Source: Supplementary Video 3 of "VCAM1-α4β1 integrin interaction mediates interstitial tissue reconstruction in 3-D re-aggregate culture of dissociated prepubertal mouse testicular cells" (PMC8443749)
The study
The authors culture dissociated cells from testes of young mice and ask how the interstitial tissue, which contains Leydig cells and CD34+ mesenchymal (stromal) cells, is rebuilt, and what integrins and the adhesion molecule VCAM1 do in it.

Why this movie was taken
It is part of the live imaging of the two sorted cell types mixed together, apparently in the control-antibody condition (no blocking antibody). Leydig cells, mostly of the adult type, come from Ad4BP-BAC-EGFP mice and carry GFP (green). CD34+ cells come from wild-type or mFLE-EGFP mice, are GFP-negative and are seen only in bright field. The cells lie on a collagen-coated glass-base dish at 34 °C. Single panel: merged GFP and bright field, one confocal slice plane, ×10 objective. Images were collected every 15 min according to the methods. Recording starts 17.5 h after inoculation; the printed clock runs from 0 to about 70.7 h. Scale bar 105 µm.

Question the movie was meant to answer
How do Leydig cells and CD34+ cells, in aggregates and on the dish, arrange themselves and behave towards each other over time?

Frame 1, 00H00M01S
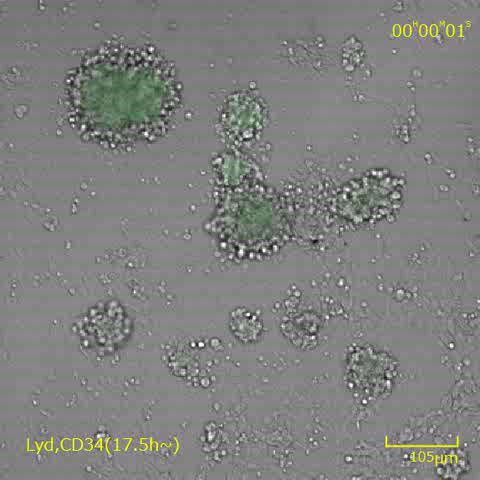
In the testis, Leydig cells make androgens in the interstitium between the seminiferous tubules, among blood vessels and CD34+ stromal cells, which form a thin meshwork around tubules and Leydig clusters. Here only these two sorted populations remain, so any order that appears must come from their adhesion to each other and to the collagen, and from their motility. Integrins grip matrix, and VCAM1 can bind integrins such as α4β1 on a neighbouring cell. With apparently no blocking antibody, this movie should show the unperturbed behaviour.

By 17.5 h after plating, the cells have already gathered into separate aggregates, roughly 50 to 160 µm across, and some nearly touch in a chain. Ad4BP-driven GFP places Leydig cells in the interior of the largest ones, inside a rim of round, GFP-negative cells. The rim could be sorted CD34+ cells, but it does not identify them: in the study's companion culture of Leydig cells alone, GFP-positive cores gain a similar rim of round, GFP-poor cells within a day. It may therefore include dying or weakly expressing Leydig cells, and a single slice can miss GFP above or below it. Several smaller aggregates show little GFP, so composition may vary. Between aggregates, single round cells lie scattered, while flattened GFP-negative cells, probably CD34+ stroma, have begun spreading on the collagen. Whether these spread cells will link or pull the aggregates together is still open.

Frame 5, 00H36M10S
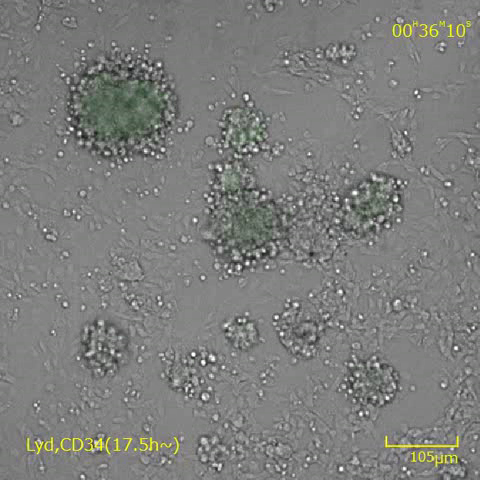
The aggregates keep their basic order through this first half hour: GFP-positive Leydig cells still fill the interiors of the largest ones, inside a rim of round GFP-negative cells, and no neighbours have fused. On this timescale sorting appears stable, as expected if cohesion among Leydig cells holds the cores together. The elongated aggregate at the end of the chain now looks rounder, perhaps compacting under contractile tension.

On the collagen, many more flattened, spindle-shaped GFP-negative cells are visible, now across most gaps rather than mainly in one corner. They are probably CD34+ cells gripping the matrix through integrins and spreading. However, they appear all at once while GFP dims in every aggregate, so a focal plane nearer the dish probably explains much of both changes. GFP is too stable for the dimming to imply Leydig cells switching off Ad4BP. The earlier impression that spreading was largely local probably underestimated it.

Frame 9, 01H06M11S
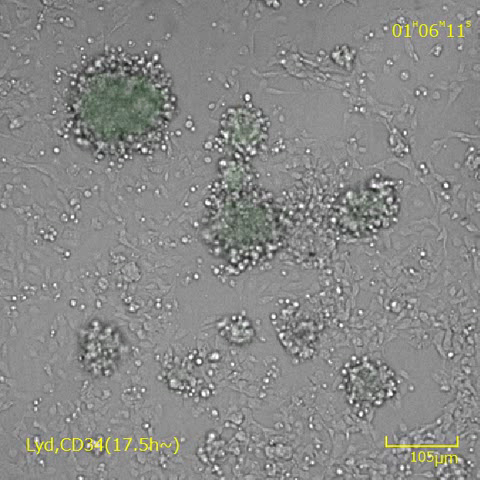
The aggregates are now starting to be deformed at their edges, probably by traction from stromal cells attached to the collagen. The smallest compact aggregate has become flatter and wider, with spindle-shaped GFP-negative cells extending from its side. The looser aggregate beside it has a tauter outer edge and stays joined to spread cells on its other side. Integrin adhesions pulled by actomyosin would produce both changes, though forces were not measured. Along the upper right, spindle cells near a small clump look more drawn out and aligned, perhaps the start of a strand between clumps.

The aggregate beyond the loose patch has stretched toward that patch, so its earlier rounding was not lasting compaction. Its GFP is fainter while the larger cores are little changed, so its Leydig cells have probably moved out of the slice or been covered by other cells. The largest aggregate keeps its Leydig core and GFP-negative rim, and no GFP-positive cores have fused.

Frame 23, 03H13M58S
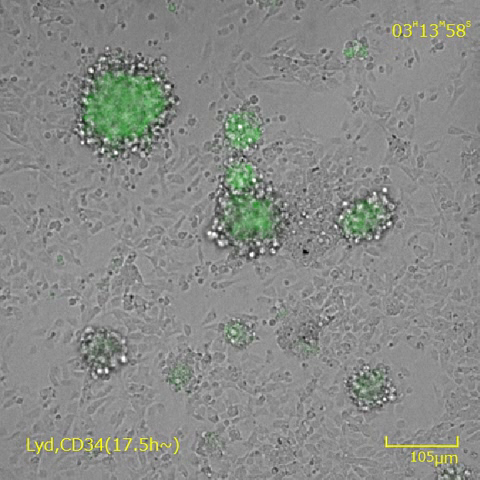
Leydig cells turn out to be present in almost every aggregate, while the overall arrangement hardly changes over these two hours. GFP rises abruptly everywhere at the end, together with a change in bright-field contrast, so refocusing or a new acquisition setting explains it better than a synchronous rise in Ad4BP expression. The stronger signal is still informative: Leydig cells fill the large cores, make up much of the smaller chain members, and appear in small clumps that had looked GFP-negative. My earlier inferences that GFP-poor aggregates differed in composition, and that Leydig cells had left the slice in the aggregate beyond the loose patch, were therefore weak.

The spread cells on the collagen remain almost all GFP-negative, and the study's culture of Leydig cells alone shows no comparable spread layer; both strengthen their identification as CD34+ stroma. Rounded GFP-negative cells still surround the largest core, but sorted stroma and shed or weakly expressing Leydig cells would look alike there. The Leydig cores stay separate, and the smallest aggregate is compact again, so lasting deformation by stromal traction remains unproven.

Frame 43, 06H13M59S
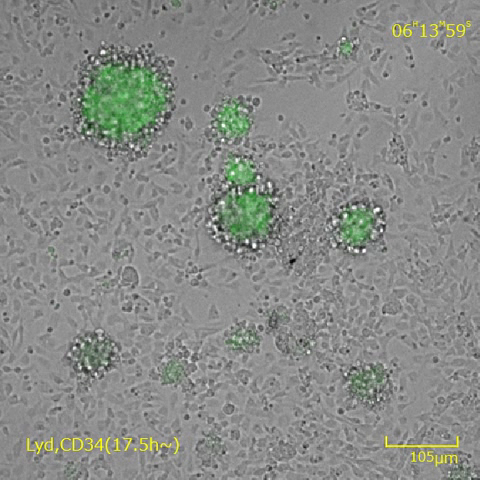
Individual aggregates are rounding up and shifting position, but their Leydig cores do not merge. The aggregate beyond the loose patch changes from a stretched oval to a nearly round body, mostly in the last hour, and moves closer to the patch. The lowest chain member also gains a smoother, rounder outline and a more evenly filled GFP core. Cell-cell cohesion and cortical tension would minimise exposed surface in this way, though weaker outside traction could contribute, and this aggregate's earlier rounding reversed.

The top chain member moves away from its neighbour and about 15–20 µm closer to the largest aggregate, mainly in the middle of the interval. Neighbouring aggregates do not shift equally, so whole-dish drift cannot explain this. Spread stromal cells probably tug or carry it, but no single pulling cell is identifiable.

The smallest aggregate flattens and widens again, suggesting reversible attachment rather than progressive spreading. The round GFP-negative rims persist, and the spread layer remains almost entirely GFP-negative.

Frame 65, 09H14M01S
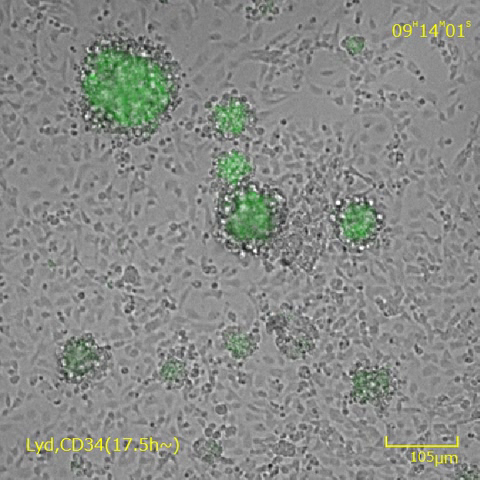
The aggregates are migrating as whole bodies rather than fusing. The largest shifts about 20 µm away from the chain's lower members and the lower-left one about 20 µm outward, while the small clump between them barely moves, so stage drift cannot explain it. Around the largest aggregate the spread GFP-negative cells, probably CD34+, creep toward it at roughly 1–2 µm/h on average, while the distant monolayer shows almost no net flow in that direction. This drift could be attraction to the aggregate or cells being towed by it. Traction from this stroma is a likely engine, but Leydig cells gripping the collagen themselves could also contribute.

As the largest aggregate moves, round GFP-negative cells trail behind its lower edge and then partly scatter, whereas its Leydig core stays intact. At least some rim cells are therefore weakly attached, which fits dead or poorly adherent cells better than a cohesive, sorted CD34+ shell.

In the chain, the middle member's core pulls about 13 µm away from the large lower core, gradually, and rounds up, although rim cells still bridge them. Contact alone evidently has not led to merging. The smallest aggregate has compacted again, and the spread layer still lacks GFP.

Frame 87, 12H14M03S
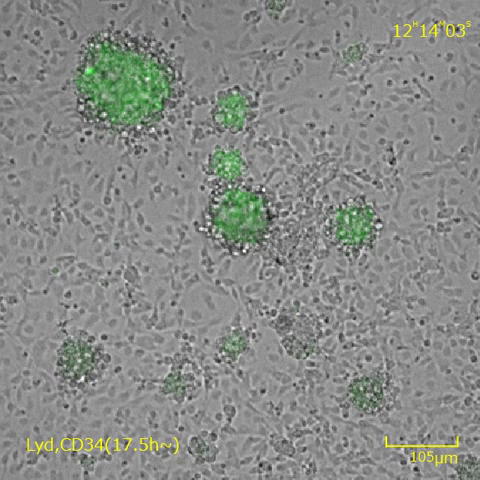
The large lower chain aggregate is crawling away from the loose patch while its Leydig core rounds up. It shifts about 15 µm sideways, steadily over the three hours, while the lower-left aggregate hardly moves, so this is its own motion. Its GFP-positive core covers about 15% more area and fills more of the outline. The aggregate may be flattening, its rim cells may be leaving or moving over it, or the slice may cut it at a wider level. The middle chain member drifts the same way, probably tethered by bridging rim cells, yet their cores stay separate.

The lower-right aggregate changes from irregular to compact and round as it moves about 15 µm, again pairing rounding with displacement. By contrast, the smallest aggregate loosens, with spindle-shaped cells around it, though its GFP is undiminished, so its Leydig cells have stayed in place. This repeated reversal suggests competition between cohesion and stromal attachment. No cores have fused, and the spread layer remains almost entirely GFP-negative.

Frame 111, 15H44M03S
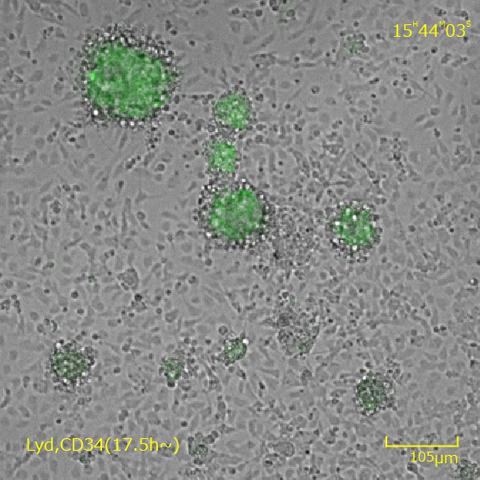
The aggregates are mostly compacting, with their GFP-positive Leydig cores intact. The largest core's GFP area shrinks by about 9%, narrowing it by only 5–7 µm, inside a persistent GFP-negative rim. The cores of the lower-left, lower-right and smallest aggregates shrink by about 12–16% and gain clearer outlines. Actomyosin tension and Leydig cohesion would do this, though a slightly different slice level could account for part of the narrowing.

The middle chain member moves about 14 µm, mainly in the last hour, away from the large lower core and nearly closes the gap to the upper member. Round GFP-negative cells now lie between these two, so it is probably being handed from one tether to another, though no pulling cell is identifiable. The small bottom clump also moves, nearly 20 µm toward the chain, while the lower-left aggregate keeps creeping outward.

By contrast, the GFP-poor clump beside the smallest aggregate flattens and loses its rounded edge, consistent with stronger spreading on collagen where few Leydig cells provide cohesion. The lower chain core, unlike the others, keeps its enlarged area, still inside a rim of round cells. No cores have fused.

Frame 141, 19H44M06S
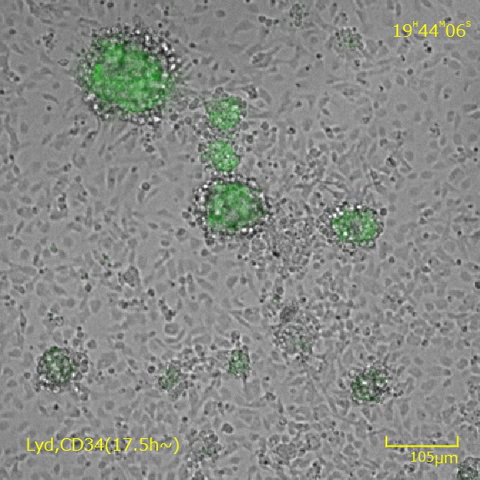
The chain aggregates are drawing together and edging toward the largest aggregate, still without mixing their Leydig cores. The upper member drifts steadily about 15 µm toward the largest core, and round GFP-negative cells now nearly fill the gap between them. On the facing side of the largest core, faint GFP streaks begin to reach out, so Leydig cells themselves may be extending toward the chain. The middle member stays put but rounds up. The lower one moves about 12 µm toward it, half of that in the last 1.5 h, until its GFP-negative rim presses against that core. My "handover" reading of the middle member now looks weak: these neighbours stayed coupled, and their separation was temporary. Rim and bridging cells, probably partly CD34+, may supply both the tether and a layer that delays Leydig–Leydig contact, while traction on collagen remains a plausible alternative driver.

Elsewhere, the lower-left aggregate moves another 15 µm outward, against any single pull across the dish. The aggregate beyond the loose patch flattens into an oval, so its rounding has again reversed. The spread layer remains almost entirely GFP-negative.

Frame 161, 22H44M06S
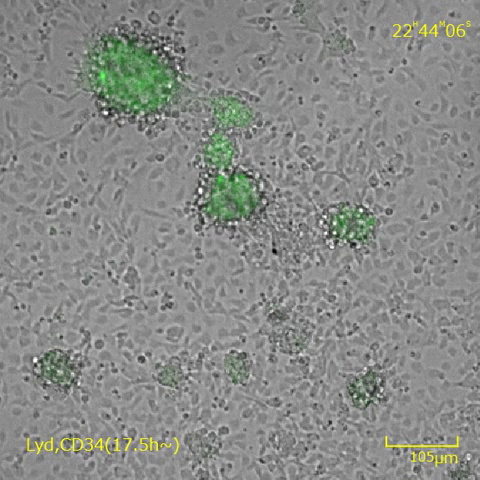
The lower chain aggregate is closing on the middle one, thinning the GFP-negative layer between their Leydig cores. Its core moves about 14 µm toward the middle member, mostly in the middle of the interval, and a brighter GFP-positive patch now reaches its edge at the contact. Round cells still separate the cores; some have probably been squeezed aside, as expected if they adhere less strongly than Leydig cells do to one another, though the slice may hide cells above or below. Fusion is not visible.

The upper member reverses its approach to the largest aggregate. It stretches into an oval and shifts about 10 µm away, mainly in one step midway, as thin strands between them become more distinct. They look like cell processes under tension, probably stromal, although faint GFP at the largest aggregate's edge leaves room for Leydig extensions. My reading of the whole chain edging toward the largest aggregate therefore does not hold for this member.

On the largest aggregate's opposite flank, faintly GFP-positive cells flatten past the round rim onto the dish and sprout thin radial spikes. Some Leydig cells are thus probably spreading on the collagen themselves, which would let them pull without stroma.

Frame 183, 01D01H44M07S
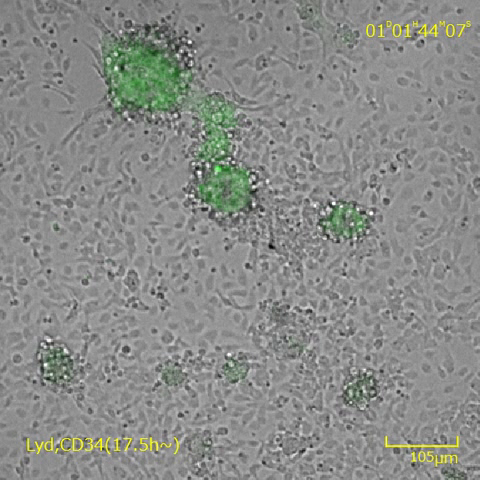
The largest aggregate lets go of the dish on its far side and moves toward the chain, and Leydig aggregates that stayed apart for a day begin to join. On the flank away from the chain, a flat, faintly GFP-positive fan of cells first spreads with radial spikes, which are either Leydig retraction fibres or stromal processes. Between about 24.7 and 25.2 h this fan releases and its margin jumps about 20 µm inward, baring the collagen behind it. The core had already been creeping toward the chain, about 22 µm in all at a steady pace, so it was probably under tension against that rear attachment. GFP-negative spindle cells stay stretched along the retreating edge.

The upper member moves about 20 µm to meet it, mostly in the last 1.5 h, as a faint GFP-positive bridge broadens, then shortens. The strands I called probably stromal therefore include Leydig cells or their extensions; the bridge may be contracting, though stromal traction could also pull.

The upper and middle members' GFP also becomes nearly continuous in the second half, suggesting direct Leydig contact, though one slice cannot prove fusion. The middle and lower cores remain divided by round GFP-negative cells. The lower core's centre now looks GFP-poor, perhaps from other or dying cells inside.

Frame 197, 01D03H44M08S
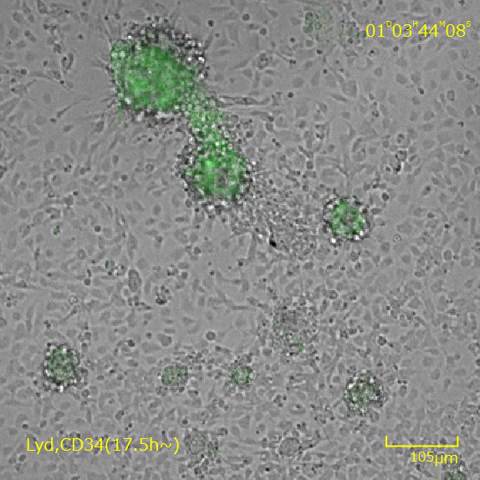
The largest aggregate and the three chain members are becoming one continuous Leydig-cell body, and it is shortening. The lower core's far end moves about 20 µm toward the largest aggregate, mainly after the first half hour. The largest core moves about 12 µm toward the chain and draws out a point on that side. The round GFP-negative cells that divided the middle and lower cores give way, and GFP becomes continuous through the junction. A very bright GFP patch that marked the lower core's facing edge now lies inside the joined mass, favouring real fusion over chance overlap in one slice.

In the second half, the upper and middle members blend into a narrow neck. Leydig cohesion and actomyosin contraction would produce this, though stromal traction may still help. GFP-negative cells persist around the outside, so merging has kept the core-and-rim order.

A faint GFP-positive tail trails from the largest aggregate's released flank, probably Leydig cells still attached there. The aggregate beyond the loose patch rounds up again but remains separate.

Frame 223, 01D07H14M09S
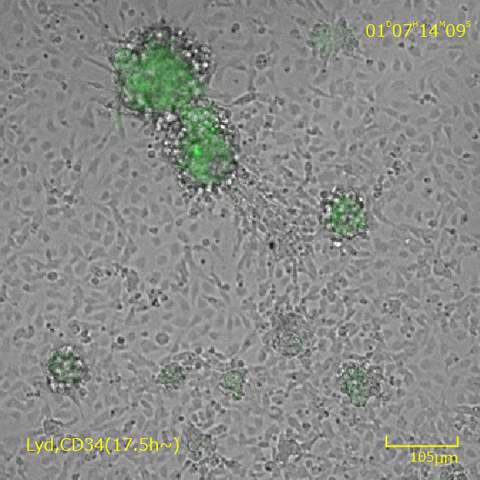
The joined Leydig body keeps shortening as its lower end is drawn steadily about 35 µm toward the largest core, which moves less than 10 µm. The connecting neck shortens and thickens and is largely absorbed into the lower lobe, leaving a constriction beside the largest core. Tissue that behaves like a viscous liquid reduces its surface this way, through Leydig cohesion and cortical tension, so these cells are probably rearranging rather than just touching. GFP-negative round cells remain outside and bunch in the cleft beside the neck, where the outline has become most concave.

On the bared collagen behind the largest core, slender GFP-negative spindle cells, probably CD34+, now point at its flank and touch it with thin processes. The surrounding monolayer still drifts toward the body at about 1 µm/h, so stroma seems to be closing in rather than only being left behind.

Behind the retreating lobe, the loose patch is pulled into aligned strands of similar cells, probably attached to collagen, which look more like a trailing tether than the engine. The largest aggregate's GFP-positive tail also becomes a longer, thinner strand.

The lower-right aggregate loses its even roundness, with Leydig cells bulging through its rim on one side. The outlying aggregates remain separate.

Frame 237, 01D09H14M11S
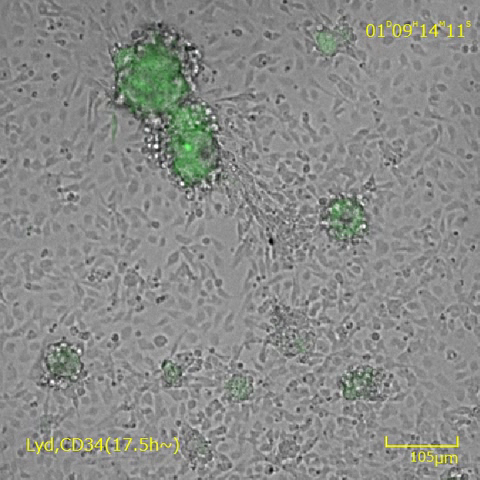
The joined Leydig body moves sideways as a unit, but its two lobes do not round into one sphere. The bright GFP patch in the lower lobe shifts about 15 µm, mostly after the first half hour. The largest core draws in the flank facing the chain and becomes rounder, while the constriction between them persists. Cohesion is therefore smoothing each lobe faster than it merges them. Stromal tethers, round cells packed in the cleft or slow Leydig rearrangement could hold up merging, so my viscous-liquid picture is incomplete.

Behind the lower lobe, GFP-negative strands, probably CD34+ cells, lengthen and align toward the loose patch, supporting their role as an anchored trailing tether. The lobe's GFP-poor patch grows more distinct and travels with it, as trapped non-Leydig or dying cells would.

The largest core's GFP-positive tail is now a short spindle almost separated from it, probably a Leydig cell left on the collagen. Small outlying clumps compact, but the lower-right aggregate spreads sideways.

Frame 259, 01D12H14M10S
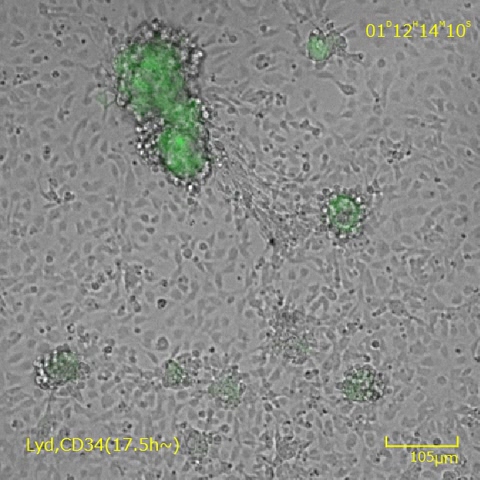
The joined Leydig body keeps fusing: its junction with the largest core broadens from a pinch into a wide GFP-positive bridge. The upper part of the lower lobe merges into this bridge, and a shallower waist now lies farther down, above a rounder end. The lower end is drawn about 10–15 µm up and sideways, while the largest core stays nearly still. Merging has therefore slowed rather than stalled, which softens my last note. Round GFP-negative cells still crowd the cleft, so they do not block it.

The lobe's GFP-poor patch fades gradually. Leydig cells may have closed over it, or it has left the slice, so it need not be a lasting dead core. The GFP-negative strands, probably CD34+ stroma, stay attached and aligned as the lobe moves away.

The aggregate beyond the loose patch tightens into a GFP-positive ring around a GFP-poor centre. The lower-right one compacts again, the small bottom clump spreads, and the lower-left one's rim cells gather on its outer side.

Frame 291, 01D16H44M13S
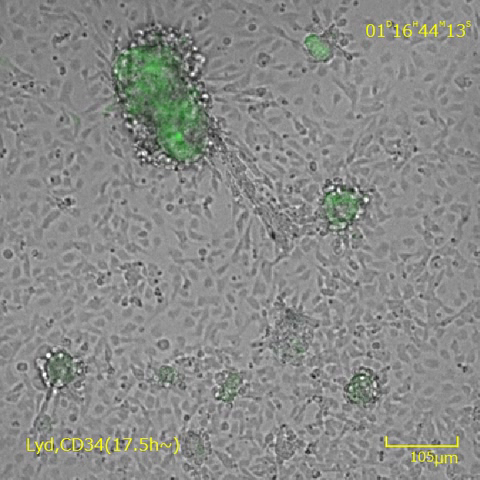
The joined Leydig body is becoming one thick oval, as its two lobes lose the waist between them. The lower end retracts about 25 µm toward the former largest core, steadily after the first hour or so, while the waist fills mainly in the second half. The bright GFP patch moves less than 10 µm, so Leydig cells are probably rearranging into a shorter, wider mass rather than being towed as a block. This restores the viscous-liquid picture I had called incomplete: merging was slow, not stopped. Round GFP-negative cells remain on the shallower flank and spread under the lower end, keeping the core-and-rim order.

Behind that end, the GFP-negative strands, probably CD34+ stroma, gather into a denser, straighter cord reaching the loose patch. Along the neighbouring flank, individual spindle cells also line up end-on to the body, their tips on its rim, whereas the distant monolayer shows no such order. They may be pulled taut by the body or steering toward it; no single cell is clearly seen entering.

The lower-left and lower-right aggregates round up, the former trailing a new GFP-negative strand. In the smallest aggregate, Leydig cells form an oval with GFP-negative cells mostly on one side, so its rim is incomplete.

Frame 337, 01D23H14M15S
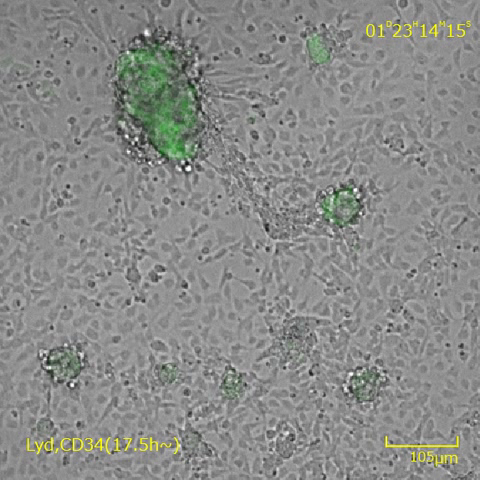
The joined Leydig body is smoothing rather than shortening. The remaining indentations in its flanks fill gradually and GFP becomes more even along it, but the lower end, which had been retracting, now stays within about 10 µm of its place. The bright GFP patch loses its distinct outline late in the interval, consistent with Leydig cells still exchanging positions, though a slice change could also blur it. Rounding may have slowed because little excess surface remains, or because stromal tension now balances cohesion. Round GFP-negative cells still collect on the formerly concave flank.

The GFP-negative cord, probably CD34+ stroma, broadens into a meshwork, mainly in the second half, and draws a sharp edge between the oval and the aggregate beyond the loose patch. My "trailing tether" was therefore too narrow: this stroma now bridges two Leydig aggregates, although they have not moved noticeably closer. The lower-left aggregate shifts about 10 µm inward, reversing its outward creep, while its trailing strand thins.

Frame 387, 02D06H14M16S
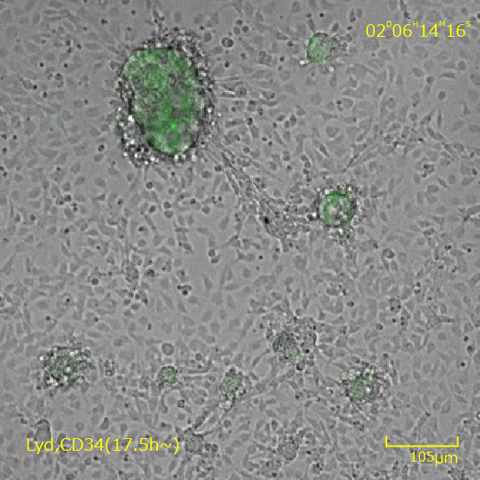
The stroma bridging two Leydig aggregates is condensing into a cord again, so the earlier broad meshwork was a passing state. Its sharp lower margin lets go within the first 3.5 h, then the GFP-negative cells, probably CD34+, narrow into aligned strands. Release of some collagen adhesions followed by actomyosin contraction would explain this order. The aggregate beyond it rounds up and edges less than 10 µm toward the cord, so any pull is weak or well resisted.

The large Leydig body loses its tapered lower end and becomes a smoother oval, while round GFP-negative cells remain in its rim. A compact bright GFP spot is clear again in its lower part, so the earlier blurring of the bright patch was weak evidence for cell exchange.

Among the outlying clumps, GFP-negative spindle cells align into new strands, mainly in the second half, suggesting that stroma links Leydig aggregates more generally. These clumps still have not fused. The smallest aggregate's Leydig core rounds up again.

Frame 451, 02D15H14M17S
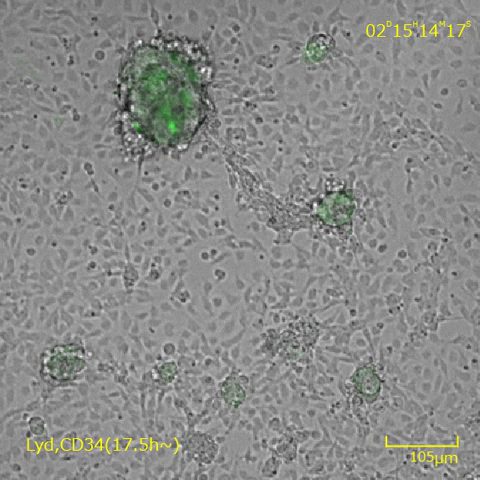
The stromal bridge is thickening and now deforms the Leydig aggregate it joins. GFP-negative cells, probably CD34+, pack gradually into a denser cord, and a broad knot of them reaches that aggregate's edge. Its round core draws out a point toward the knot, mainly in the second half, yet barely moves. Tension along the cord would explain this, resisted by other attachments.

The large Leydig body rounds up as its lower end retracts about 15 µm. Its GFP becomes patchier and leaves a pale border, mostly late; CD34+ cells may be covering or entering its margin. However, GFP has been fading slowly in every aggregate, probably by bleaching, so dim marginal Leydig cells could drop from view, and a shifted slice is also possible. One bright GFP-positive cell among the rim cells moves about 25 µm to the core's edge, consistent with Leydig cells still sorting inward.

Lower-left and lower-right aggregates become smoother, while the GFP-poor clump between spreads. Strands among the outlying clumps mostly fade, and one small clump shifts away, so my claim that stroma generally links aggregates was too broad.

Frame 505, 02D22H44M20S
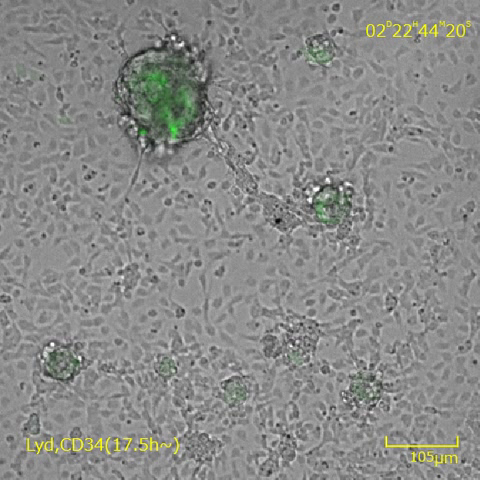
The stromal bridge is tightening into a narrower cord, while the Leydig aggregates at its ends become rounder. GFP-negative cells, probably CD34+, draw together gradually, mainly in the second half, and the knot shrinks to a compact mass joined to the smaller aggregate by only a few strands. Actomyosin contraction would explain this, though cells may also be leaving the cord. The aggregate shifts less than 10 µm toward the cord, but its pointed side rounds off. Its deformation was therefore reversible, and cord tension does not steadily overcome Leydig cohesion.

The large Leydig body changes from oval to nearly round at a steady pace, while its bright GFP spot hardly moves. Its GFP-positive area shrinks by about a fifth within a smooth outline, and flattened, GFP-negative cells now appear to wrap much of that outline, with round rim cells left mainly in patches. A stromal sheath, probably CD34+, would look like this, though bleaching, a shifted slice or flattened dim Leydig cells could contribute. The GFP-positive cell slides about 10 µm along the lower edge without entering, weakening my claim of continuing inward sorting. Beside it, a GFP-negative spindle cell remains stretched onto the dish, probably anchored by integrins.

The lower-left aggregate rounds up, but the lower-right one regains a loose rim of round GFP-negative cells, so its smoothing was temporary. The outlying cores remain separate, and the spread layer stays almost entirely GFP-negative.

